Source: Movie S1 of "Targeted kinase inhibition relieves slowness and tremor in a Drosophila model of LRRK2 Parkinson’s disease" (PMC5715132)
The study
The authors express forms of human LRRK2, including the Parkinson's mutation G2019S, in dopaminergic neurons (TH-GAL4) of adult Drosophila. They touch the legs with sucrose and measure the feeding reflex of the proboscis, also testing L-DOPA and LRRK2 kinase inhibitors.

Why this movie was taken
It is a sample high-speed recording for measuring proboscis movement. The text lists wild type then TH>G2019S for Movies S1 and S2, so this is most likely the wild-type control; the caption does not say, and the exact control genotype is not given. In the assay, starved male flies are glued ventral side up to card and a droplet of 100 mM sucrose is presented to the legs. Single greyscale view through a stereomicroscope, no fluorescent marker. Filmed at 200 frames per second (5 ms per frame); 66 frames in the file, but whether every recorded frame is kept is not stated. No clock or scale bar. The authors later marked the eye and proboscis tip in each frame and measured their separation.

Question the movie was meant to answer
How does the position of the proboscis change over time, how fast, and how smooth is any movement?

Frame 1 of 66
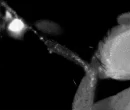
This is the fly's feeding reflex, a short path from taste to movement. Sugar-sensing neurons in the bristles of the tarsus, the foot of the leg, detect sucrose and signal through the ventral nerve cord to the subesophageal zone of the brain. Motor neurons there drive muscles that swing the rostrum out of the head, straighten the haustellum and open the labellum at the tip. Work by others shows that hunger and dopamine raise the gain of this path, with the TH-VUM dopaminergic neuron promoting extension. That is why LRRK2-G2019S in dopaminergic neurons might alter it; this recording, probably the control, shows what the intact circuit can do.

At this moment the reflex appears to be at rest. The head, with its large compound eye, carries no proboscis projecting into the open space beside it; the mouthparts are probably folded against the head, partly hidden behind the bent foreleg. That leg reaches outward, its slender tarsus ending at or beside a very bright body that is probably the glare from the sucrose droplet. Taste contact may therefore have already begun, but a single frame cannot establish when, or whether the motor neurons have started firing.

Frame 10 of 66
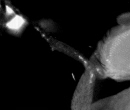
The foreleg moves before the mouthparts do, and the sucrose droplet moves with it. Over roughly the first 30–35 ms, at the stated frame rate, the knee end of the femur, the tibia and the tarsus slide together across the front of the mouthparts, away from the thorax, with the tarsus also tilting slightly toward the head; then the leg nearly stops. The droplet's glare shifts the same way, by about the same amount, and slows at the same time. Because the femur travels too, the movement is not made at the knee alone. The shared timing favours passive dragging of the leg by the moving droplet, although a leg response driven through the ventral nerve cord by taste or touch remains possible. A dark gap opens between the tarsus and the presumed droplet by about frame 5; the tarsus may also have tilted out of focus, so lost contact is likely but not certain.

The proboscis still does not project beyond the leg and head, so extension is not evident. If sugar neurons were stimulated, their signal may still be accumulating in the subesophageal zone, where feeding motor neurons must reach threshold, but no neural activity is visible here.

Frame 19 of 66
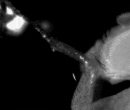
The feeding reflex has now become movement: the proboscis is leaving its folded position, so its motor neurons have very probably fired. Over the first 35 ms or so, soft tissue between the head and foreleg shifts only modestly, with a small lobe near the lower head margin changing shape and moving away from the knee. In the next 10 ms the wedge in front of the eye broadens sharply, and tissue emerges on the far side of the knee. The eye facets and leg stay nearly still, so this is not a movement of the whole head.

The tissue is probably the rostrum swinging out, carrying the haustellum behind the leg. In other work, muscle 9 lifts the rostrum and further muscles unfold the distal segments. The slow start and abrupt step would fit muscle force building before the joint swings freely, but the leg hides the tip, so its true onset and speed cannot yet be read.

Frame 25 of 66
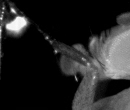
The proboscis is now extending in earnest, and its muscles seem to be driving one continuous swing. Over 30 ms a blunt lobe, probably the haustellum with the labellum at its end, advances past the knee in nearly equal steps, slowing slightly at the end, with no visible pause or reversal. The preceding slow phase has therefore given way to sustained motion, as expected if extensor motor neurons keep firing after the joint is released, although momentum could contribute.

The lobe also lifts away from the femur, so it is rotating as well as advancing. Meanwhile a cleft opens between the outgoing tissue and a finger-like lobe that rises beside the eye, probably the maxillary palp, which is borne on the rostrum; the lower head margin also flattens, fitting a rostrum drawn out of the head. The smaller lobe beyond the tibia moves outward with the tip rather than with this palp, so it is probably distal proboscis seen past the leg. Labellar spreading is not evident.

The leg shifts slightly toward the head late on, and the thin tarsus now appears as a fine thread running to the droplet's edge, so renewed or persisting taste contact is possible.

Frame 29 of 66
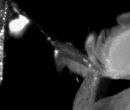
The extending proboscis is changing from reach to posture: its outward advance slows while its end unfolds. In the first 5 ms the tip still takes a full step, becomes angular, and a notch separates it from the shaft, probably the boundary between labellum and haustellum. Over the next 15 ms the tip keeps this flared form and lifts toward the tibia as the shaft straightens, with outward steps only about a quarter to a third as large as before. This is probably the labellum extending at its own joint; in other work labellar extension follows haustellum extension and precedes spreading of the lobes (PMC5315463), and extension and opening use different muscles (PMC7316511). Early spreading, seen partly behind the leg, could give a similar outline. The labellum also lies against the far end of the tibia here, so the leg may be slowing it.

The maxillary palp swings away from the head throughout, so the rostrum is probably still moving out even as the tip slows. The sucrose droplet drifts closer, but the labellum has not reached it.

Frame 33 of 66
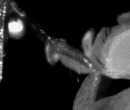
The proboscis has not finished extending: after slowing, its tip speeds up again in a second surge over about 15–20 ms, fastest around frame 32, and then eases. The slowing was therefore not the end of the reach. As the surge peaks, within a single frame, the labellum turns from a ragged, angular end into a broad pad with a pale front rim. This is probably the labellum extending or rotating to present its feeding surface, through muscles at its own joint, although early lobe opening or a change of viewing angle could contribute. The haustellum also lifts closer to the tibia, and the palp swings farther from the head, so the rostrum probably still contributes.

In the same frame the droplet's glare loses its projecting lobe, the tarsus turns from one thin thread into faint, blurred strands, and the knee, still for the previous 15 ms or so, shifts slightly headward. The tarsus has probably slipped free of the liquid, perhaps knocked loose as the labellum pushed past the end of the tibia. The palp's step across this frame is no larger than its neighbours, so missing frames are an unlikely explanation. The labellum still does not visibly reach the sucrose.

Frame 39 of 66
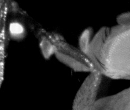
The proboscis is nearing full reach: over about 30 ms its tip still gains ground, but mostly in shrinking steps, nearly stalling around frame 38 before a small final advance. The maxillary palp swings farther from the head along with it, so the rostrum is probably still rotating outward as its extensor muscles approach their limit or meet rising joint stiffness.

The labellum also tilts up toward the tibia, changing from a broad pad to a wedge with a sharp notch at the haustellum. This fits rotation at the labellar joint that aims the tip at the food, but fully spread lobes are not evident. The tissue beyond the tibia advances too, as expected for distal proboscis partly hidden by the leg.

Late on, the droplet and its support shift toward the fly, and the tarsal end blurs. A gap still separates labellum from sucrose, so no feeding contact is visible.

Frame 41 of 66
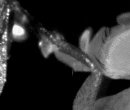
The proboscis is now mostly holding its reach, with the remaining movement concentrated at its tip. Over these 10 ms the maxillary palp keeps nearly the same angle and the haustellum's outline barely changes, so the rostrum has probably stopped swinging out. Its extensor muscles may be balancing the recoil of stretched cuticle and soft tissue, which would need continued motor neuron firing to hold the pose.

The labellum still edges outward and tilts slightly further toward the tibia, in small steps across both frames. This fits fine rotation at the labellar joint, where separate muscles can adjust aim after the larger segments settle. The lobes do not visibly spread further.

The droplet and its support move toward the fly at the same time, narrowing the gap as much as or more than the labellum does. The tibia shifts slightly headward, possibly pushed passively through the tarsus. Labellar contact with the sucrose is still not visible.

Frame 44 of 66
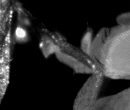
The proboscis has stopped gaining ground and now gives back a little, so it appears to have reached, at least briefly, the peak of this extension. It holds for about 5 ms, then the maxillary palp swings slightly toward the head and the haustellum shifts the same way while sagging away from the tibia. The eye stays still, so the mouthparts are moving on the head. The labellum keeps its wedge shape; its front edge eases back while its pointed end barely shifts, with no sign of further lobe spreading.

The reversal is far smaller than the earlier swing and need not mean that retractor motor neurons have fired. The droplet's support keeps pressing toward the fly and the tibia starts moving headward before the proboscis follows, so the leg may be nudging it passively. A slight drop in extensor force would look similar. The droplet's approach still narrows the gap, but the labellum does not visibly touch it.

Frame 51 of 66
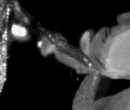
The proboscis is holding near full extension while the labellum makes a fine reach toward the sucrose. The small retreat I described earlier did not develop into retraction: the palp barely moves for most of these 35 ms, then leans slightly outward, while the labellum's front edge gains a little ground until about frame 49 and then slips back slightly. Continued extensor drive probably holds the large joints while distal muscles, or slight rotation of the haustellum, adjust the tip. The labellum's outline softens at the end, but its lobes do not clearly spread.

Around frames 48–49 a dim extension of the droplet spans the gap to the labellum's bright front for about 10 ms, then breaks off. The droplet lengthens toward the labellum while its support is already backing away, which fits a brief bridge of liquid. Such contact would let labellar taste neurons sample sugar directly, but blur leaves it unproven; no drinking is visible.

The droplet's support stops pressing inward and reverses at about frame 46, and the tibia and knee reverse with it within about 5 ms. This fits a leg carried passively by a tarsus still attached to the droplet or support, though active leg movement remains possible.

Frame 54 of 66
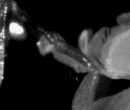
The proboscis regains a little reach while the sucrose moves away, so the feeding posture is holding, with no retraction after the possible contact. Over 15 ms the maxillary palp leans farther from the still eye and the haustellum shifts outward with it, so the rostrum is probably rotating slightly. The labellum's pointed end moves more than its front edge, suggesting a small turn at its joint rather than lobe spreading.

Sustained extensor drive could produce this, but the tibia and knee slide outward by a similar amount as the droplet's support withdraws. The small retreat earlier accompanied headward tibia movement, so the pairing now works in both directions. That strengthens the idea that the leg nudges or restrains the proboscis, and these small shifts need not reflect changes in motor neuron firing.

The droplet retreats faster than the labellum advances, widening the gap. The labellum's bright front patch shrinks mainly in the first 5 ms; a liquid film could be receding, but a changing reflection is equally plausible, so drinking remains unproven.

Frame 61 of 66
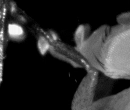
The rostrum and labellum now part ways: the rostrum keeps swinging outward while the tip stops gaining ground and draws back slightly. Over 35 ms the maxillary palp moves steadily away from the still eye, and the haustellum lifts behind the tibia until only a thin strip shows below it. The labellum's front edge advances until about frame 57, then eases back as the labellum narrows from a wedge into a pointed diamond.

Extensor muscles are therefore probably still driving the rostrum, while the labellum turns or changes shape at its own joint. The tissue beyond the tibia also condenses into a bright lobe; this may be the opposite labellar lobe, so early spreading is possible, though rotation about the long axis could look alike.

The tibia shifts only slightly, and not in the direction of the lifting haustellum, so leg nudging explains this movement less well than the earlier ones. The labellum remains clear of the sucrose.

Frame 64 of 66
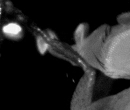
The proboscis stays extended while its tip makes another small reach. For about 10 ms the labellum continues the slight draw-back I described, then in the last 5 ms it steps outward by more than it had just lost. The maxillary palp lifts a little more, then nearly stops, so the rostrum appears close to the end of its swing. The late step therefore probably comes from the haustellum or labellar joint, with continued extensor drive holding the base.

The knee and tibia slide outward steadily across all three frames, slightly faster during the step. The labellum was still easing back while the leg already moved, so the leg does not simply carry the tip along. Release of a restraint, acting with a delay, remains possible.

The bright lobe beyond the tibia moves out but dims rather than opening, which weakens my suggestion of early labellar spreading. The droplet and its support withdraw again, so the gap stays open and no drinking is visible. Neither the palp nor the haustellum shows retraction.

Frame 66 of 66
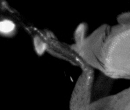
The proboscis is still held out as the recording ends, and its tip extends a little farther as the sucrose recedes, to the farthest reach of the recording. The labellum continues the outward step I described, moving more in the first 5 ms than the second, while the palp barely moves. The rostrum is therefore probably being held near its limit by sustained extensor drive. The tibia and knee slide outward too, about two thirds as far and with the same slowing, so leg movement or release of a restraint could explain part of the tip's gain, with haustellar or labellar movement supplying the rest.

The labellum also broadens slightly, with a clearer rim around a darker centre. Its lobes may be starting to part, but rotation or focus could look alike.

The droplet withdraws faster than the tip advances, and drinking is never shown. Overall, most of the reach took roughly 100 ms at the stated frame rate, in two surges with small later adjustments; retraction lies outside this recording.

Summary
A starved fly's sugar-sensing tarsal neurons can trigger feeding motor neurons in the subesophageal zone, whose muscles swing out the rostrum, unfold the haustellum and aim the labellum. The movie shows the movement, not the neural firing. At 5 ms per frame, the foreleg and sucrose droplet shifted together during the first 30–35 ms while the mouthparts stayed folded. Soft tissue near the mouth then moved slightly, and the proboscis broke free at about 80–90 ms. By 120 ms the distal proboscis had passed the knee. Its tip slowed at 125–140 ms, surged again to a second peak near 155 ms, as the tarsus probably slipped off the droplet, and approached full reach at 190–200 ms as the labellum turned. A slight retreat at 215 ms did not become retraction. Possible liquid contact at 235–240 ms is unproven, and no drinking is seen. From 265 to 300 ms the rostrum rotated further while the tip gained little and then drew back slightly. The tip then reached out again, and was at its farthest when the recording ended at 325 ms, probably under sustained extensor drive.

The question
Partly. The proboscis goes from folded (frame 1) to well extended (frame 41), with most of the reach between about frames 17 and 39, roughly 110 ms if no frames are missing. The movement has two surges: a nearly even swing in frames 19–26, a slow stretch at about a quarter to a third of that speed until frame 29, and a second surge peaking near frame 32 almost as fast as the first. It then decelerates, retreats slightly at frame 44 and gains a little by frame 66. There is no obvious repeated oscillation. The palp swings steadily through the second surge, so missing frames there are unlikely. The leg hides the early tip, and moving leg and droplet may nudge the proboscis. Without a scale, absolute speed is unavailable; without retraction or a confirmed genotype, this recording alone cannot show a LRRK2 effect.

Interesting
First, the rostrum and tip separate: between frames 54 and 61 the maxillary palp keeps swinging while the labellum stalls, and in the last frames the tip advances while the palp is still. Other work assigns rostrum and labellum to different motor neurons (PMC7316511); eye-to-tip distance would miss this. I am fairly confident of the movement, less of its cause. Joint-angle tracking with silencing of individual motor neurons would test it.

Second, the reach slows and surges again (frames 26–32). The segments may be recruited in turn, rostrum, haustellum, then labellum, as described in other flies (PMC5315463); or the labellum may be held up against the end of the tibia until the leg gives way. The two surges are clear, the cause uncertain, and it matters for any measure of smoothness. Filming with the touched leg held clear of the mouthparts would separate these.

Third, extension persists, and the tip gains ground, as the droplet recedes without proven drinking (frames 51–66). Earlier leg taste could sustain motor drive, or tarsal contact may continue, since the leg moves with the droplet's support; leg movement may also release the tip. Persistence is clear, cause uncertain. Brief optogenetic stimulation with the leg fixed, in longer recordings, would separate these.

